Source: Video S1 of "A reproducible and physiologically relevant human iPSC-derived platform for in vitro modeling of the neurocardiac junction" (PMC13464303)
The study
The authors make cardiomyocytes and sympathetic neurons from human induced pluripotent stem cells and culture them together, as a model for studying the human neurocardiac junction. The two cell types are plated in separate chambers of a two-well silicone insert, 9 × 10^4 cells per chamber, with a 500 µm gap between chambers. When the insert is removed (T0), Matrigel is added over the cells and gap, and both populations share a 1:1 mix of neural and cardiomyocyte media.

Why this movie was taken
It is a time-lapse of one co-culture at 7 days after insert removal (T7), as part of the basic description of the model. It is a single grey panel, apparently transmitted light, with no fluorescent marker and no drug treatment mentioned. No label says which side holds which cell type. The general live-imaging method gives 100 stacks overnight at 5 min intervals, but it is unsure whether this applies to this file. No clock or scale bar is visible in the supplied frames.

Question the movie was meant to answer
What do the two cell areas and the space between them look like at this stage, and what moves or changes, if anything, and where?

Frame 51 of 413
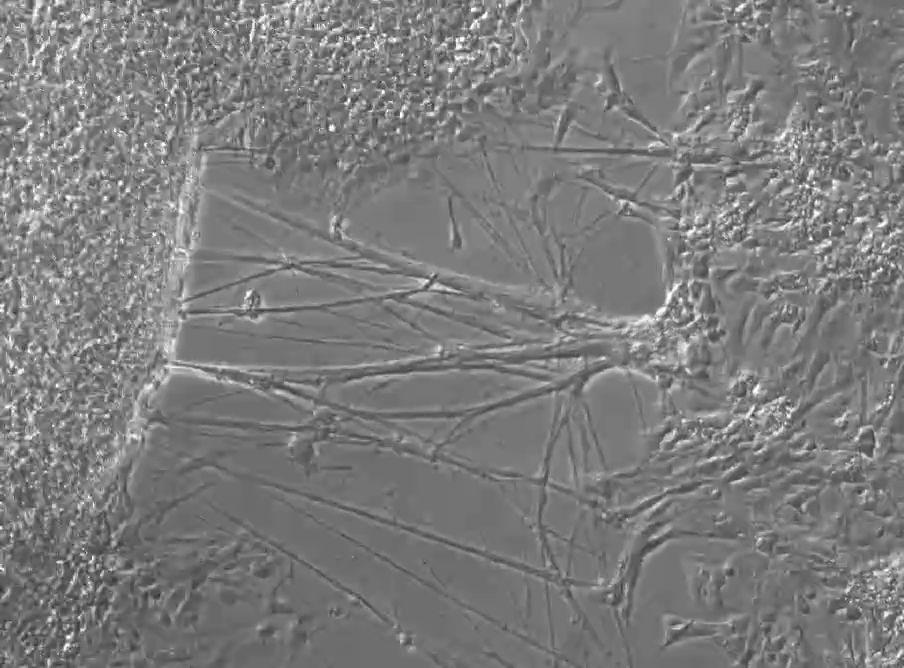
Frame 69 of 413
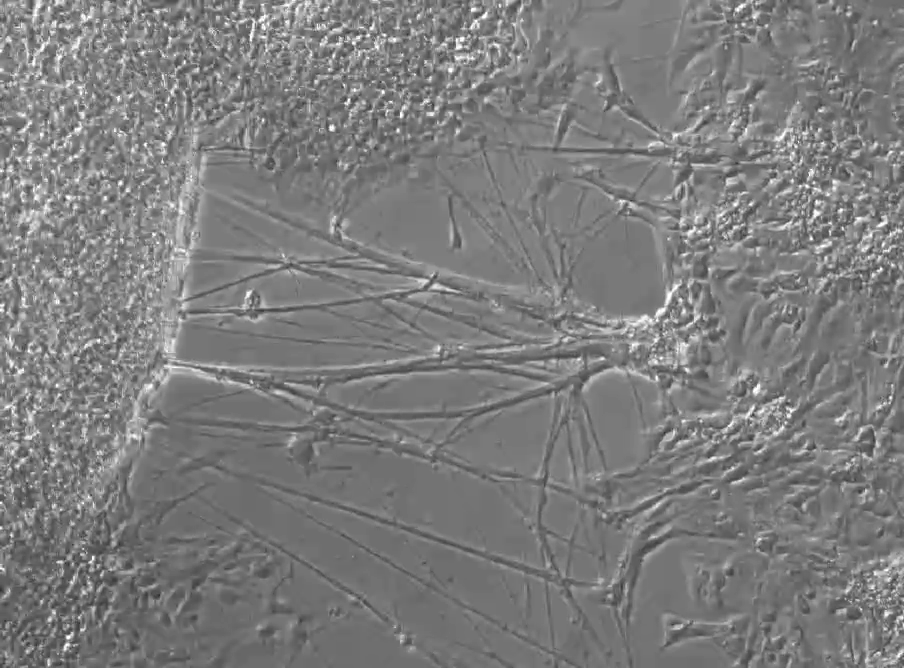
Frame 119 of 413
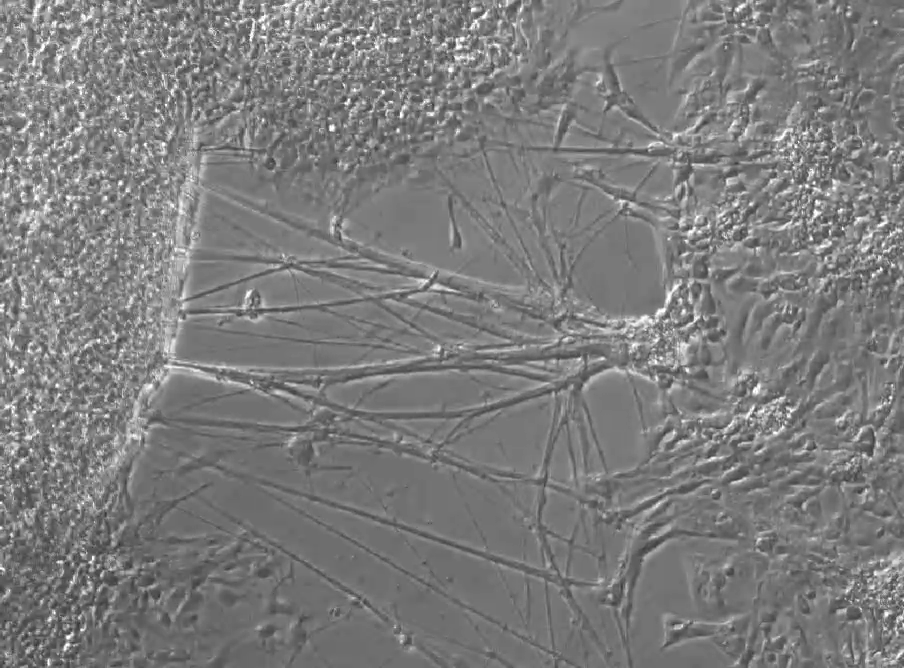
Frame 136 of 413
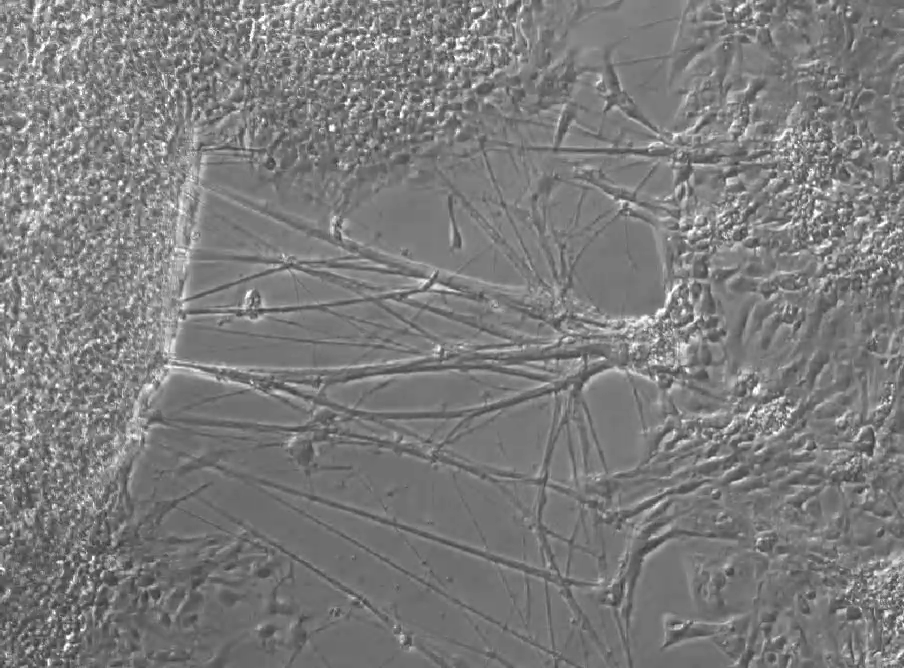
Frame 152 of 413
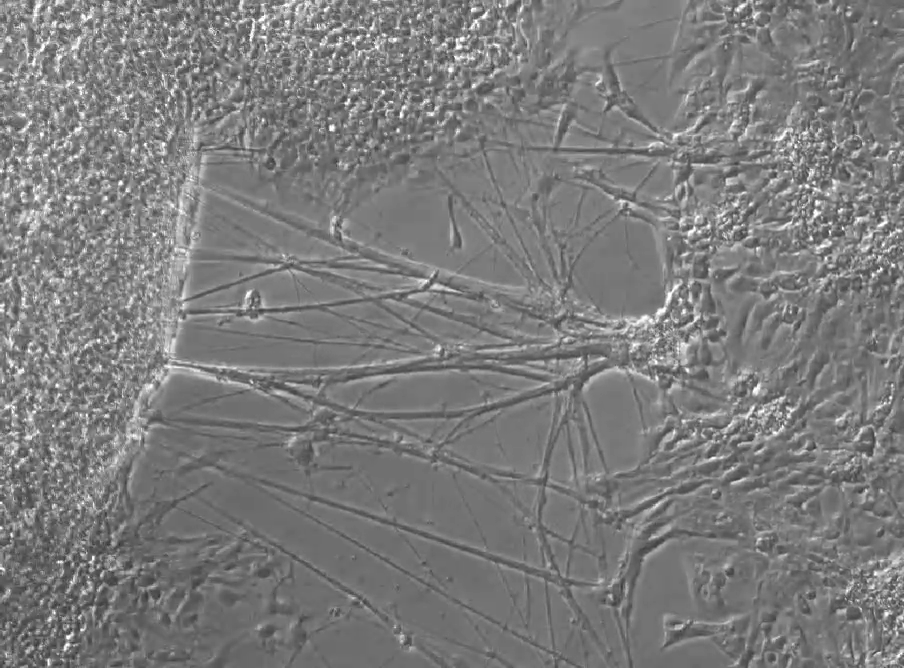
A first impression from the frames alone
Beats stretch the axon-like cables along a gradient, while the dense layer stays still. The cable ends follow the cluster almost fully, mid-gap segments move less, and movement falls to about a quarter at the dense edge (notes 6 and summary). The cables are therefore stretched, not carried along whole, and each beat loads axons that end on moving muscle. Stretch can open mechanosensitive channels in some neurons, so muscle could signal to the neuron mechanically, without a chemical synapse. That last step is a guess, because no neural activity is recorded.

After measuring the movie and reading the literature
Beating heart cells stretch the bridging nerve-like cables
In one culture, each of eight contractions of a clump of lab-grown heart cells lengthened the two best-tracked nerve-like cables crossing the gap by about half a percent or slightly more, while the packed sheet at the far end showed no movement that this compressed video could detect.

Untested first: the film has no neural signal, no marker, no drug and no second movie. It can show that cables stretch, not that neurons feel it.

The packed sheet on the left is probably sympathetic neurons and the clustered right side cardiomyocytes, by analogy with Figure 4B. The film is fast: eight complete beats, one per 45-54 frames.

On each beat the cluster moves 4.4-5.0 pixels away from the sheet. Along the central cable the movement falls from 5.0 pixels at the cluster to 2.0 in mid-gap and 0.6 at the sheet edge, about 11%, not a quarter. About half the fall lies in a 66-pixel collar beside the cluster, with local strain near 3%. That collar may be cell-laden rim tissue or may lift out of plane.

Outside the collar, two cleanly tracked cables still lengthen in 8 of 8 beats: the central by 0.31-0.52%, the lower by 0.57-0.76%. After allowing for straightening the gains are 0.48-0.64% and 0.48-0.71%. The two merge near the sheet, so they are not fully independent. The method reads zero for a rigid shift, 0.97% for a synthetic 1% stretch and at most 0.26 pixels at rest. Objects off the cables stay put, and a cable ending elsewhere hardly changes.

Some measurements go the other way. The upper route is irregular, with mid-gap points moving less than points nearer the sheet, and left of a jump between structures it gains only 0.13-0.39%. The lower cable is not monotonic. A crosslinked network fits these better than independent elastic strings, so the smooth gradient is claimed for the central cable only.

'The dense layer stays still' is weaker than it looks: the encoder left 50-100% of its pixels bit-identical between rest and peak, against 2% in the cluster. Two probably independently coded frames limit any rightward motion to a few tenths of a pixel.

Are these axons? In another culture, PRPH- and MAP2-positive bundles cross the gap, but alpha-actinin-positive cells and strands lie among them. Axons are likely, not shown.

The mechanical-signalling idea has no support here. Slow stretch to 18% left firing and somatic calcium unchanged in sensory neurons, and membrane stretch can lower axonal excitability. Neuronal firing rose by day seven in one line but not significantly in the other, and neither is beat-locked.

The parts of the paper read do not describe the motion, and ten searches found no such measurement. It is an expected result of tethering, mainly useful as a caution for co-culture work. Decisive test: neuronal calcium with contraction blocked.

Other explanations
1) Rigid carriage: tested, fails; a rigid shift gives 0.01 px, measured 3.4-4.2 px on central. <3%.
2) Straightening of slack only: tested; takes up 0.4-0.7 px on lower and <0.2 px on central, and +0.5-0.6% remains outside the collar. An earlier, badly traced path gave a larger, opposite-sign central term. ~7% as sole cause.
3) Moving gel: off-cable rod and debris 0.00-0.02 px, though codec freezing could hide small motion there. ~4%.
4) Codec artefact: cannot make a repeated graded pull, but undermines 'dense layer still'.
5) Cables are cardiomyocyte or stromal strands: not testable here; Fig. S7A shows alpha-actinin strands beside axon bundles, Fig. 4B shows radial CM strands. ~25%.
6) The 3% collar is cell-laden rim tissue or out-of-plane lift, not axon: not testable, ~40% for the collar only; the stretch outside the collar does not depend on it.
7) Network of crosslinked and sliding strands instead of single elastic cables: favoured for the upper route by its irregular steps.

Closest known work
Nearest: PMC4547500 (opened): axons bridging two surfaces, stretched stepwise from 1% to 18% over 5 min, no change in spontaneous firing or somatic calcium. Same: tethered bridging axons, ~1% included. Differs: sensory neurons, slow motor-driven stretch. Left as new: the stretch is imposed by the cells' own beating, cyclically, in a human neurocardiac co-culture, with a size.
PMC7190353 (opened): single axons stretch reversibly, tension buffering; makes this ordinary mechanics.
PMC9843873 (opened): nodal membrane stretch opens K2P channels and lowers excitability; opposite in sign to simple activation.
PMC8955890, PMC9630755, PMC12468161 (opened, keyword search): neurocardiac co-cultures, no pulling on axons found.
PMC9737466 (opened, passages): motion analysis of cardiomyocytes only.
PMC13320145 (opened, passages): cardiac sensory neurons with cardiomyocytes, no axon strain found.
PMC8902305 (opened): no keyword match.
PMC10999686 (abstract only): force from axon bundles.
PMC13464303 (source, opened): motion not described.

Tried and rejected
Withdrawn on recheck: 'three cables, 0.7-1.0%'; the upper total included a 17 px segment (x482-497, 7.5%) joining two structures. Without it, 0.13-0.39%. The upper x184-290 piece alone gave 0.75-1.25%, and the right piece (497-620) 1.6-2.3%; neither is used, because the middle shortens. Replaced: the first path trace detoured through off-axis nodes; redone with smooth hand-drawn centrelines. The first null used windows overlapping beat onset for some beats and gave 1.0 and 3.6 px; redone in a check. 'Dense layer 0.00 px' was downgraded after bit-identical pixels were found. Lower-cable nodes at x400-500 have little texture, so single segments there are unreliable. No real time or micrometre scale was assumed.

